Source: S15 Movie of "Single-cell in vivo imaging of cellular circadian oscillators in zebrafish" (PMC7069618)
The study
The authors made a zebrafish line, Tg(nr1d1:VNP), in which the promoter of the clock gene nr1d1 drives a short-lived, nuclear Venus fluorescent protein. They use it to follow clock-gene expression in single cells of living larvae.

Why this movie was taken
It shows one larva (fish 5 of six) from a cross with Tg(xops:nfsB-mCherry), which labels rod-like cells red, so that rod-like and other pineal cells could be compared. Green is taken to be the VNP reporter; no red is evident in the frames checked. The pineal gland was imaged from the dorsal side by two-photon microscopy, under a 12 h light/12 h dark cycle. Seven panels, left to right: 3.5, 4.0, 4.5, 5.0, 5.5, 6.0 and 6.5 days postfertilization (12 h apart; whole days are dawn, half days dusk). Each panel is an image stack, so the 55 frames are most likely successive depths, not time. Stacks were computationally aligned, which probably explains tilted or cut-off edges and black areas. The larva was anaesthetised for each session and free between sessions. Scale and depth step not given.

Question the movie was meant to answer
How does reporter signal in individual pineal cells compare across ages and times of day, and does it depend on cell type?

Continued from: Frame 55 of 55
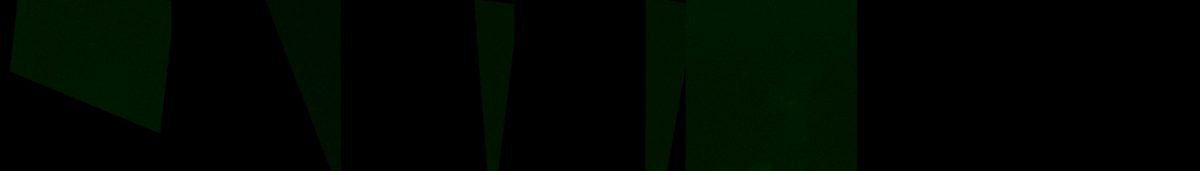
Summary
The zebrafish pineal gland combines light-sensing photoreceptor cells, which keep their own clocks, with projection neurons. CLOCK and BMAL proteins drive nr1d1, whose protein represses bmal; short-lived VNP therefore reports recent nr1d1 promoter activity, with some protein lag. Frames 1 to 55 descend through the gland, so nuclei appearing or fading within a panel reflect depth. Biological change lies between panels.

At the 3.5-day dusk, many cells express VNP modestly. At the 4.0-day dawn, much of this signal is weaker, while a few nuclei are brighter. From 4.5 to 6.5 days, most unsaturated nuclei that can be matched between sessions are brighter at dusk (4.5, 5.5, 6.5) than at dawn (5.0, 6.0), typically by 1.4 to 1.8 times. High-output cells on both flanks and in the core remain intense at dawn and dusk. Many mid-depth nuclei ring a dim centre (frame 32); deeper ones border a dark space (frame 43). Most clear nuclei are gone by about frame 52, apart from a small deep spot.

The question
The movie answers this partly. Reporter signal generally rises with age, and many ordinary cells have higher signal at dusk than at dawn. Frames 22 and 32 show this best, with support from the chain around the dark space in frame 43, which is about twice as bright at 5.5 and 6.5 days as at 5.0 and 6.0. Levels differ severalfold between neighbouring cells, and a minority stays bright at both times. This suggests that baseline and perhaps rhythm differ between cells, but saturation hides swings in the brightest ones. Two samples per day cannot give phase. Whole stacks line up closely, but single nuclei can come into focus a few planes apart, so each is best compared at its sharpest plane. Dependence on cell type is not answered: no mCherry is evident here or in two sister larvae checked, so neither pattern can be assigned to rod-like cells.

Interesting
1. High-output cells recur at similar sites on both flanks and in the core (frames 22, 32, 43). They may be a distinct cell type or maturation state with a high nr1d1 baseline. A sister larva of the same cross also has a few flank and core cells that stay intense at dawn. I am fairly confident of the group, not its identity. Cell-type markers and unsaturated imaging every few hours would test this.

2. Between 3.5 and 4.0 days, several high-output nuclei brighten while many ordinary ones dim (frames 22, 32). A developmental rise in baseline may overlay an existing daily rhythm. One companion larva raised in constant darkness also brightened with age but had a weaker, less consistent dusk-dawn alternation, which fits two separable processes. Confidence is moderate, because depth or a different phase could contribute. Tracking cells hourly from 3 days, in light cycles, constant darkness and clock mutants, would separate these.

3. Thin processes and rims of weak signal accompany some bright nuclei (frames 16, 22). VNP may spill into cytoplasm and reveal cell shape, or the signal may be autofluorescence. Confidence is low. A membrane label, reporter-negative siblings and spectral imaging would decide.

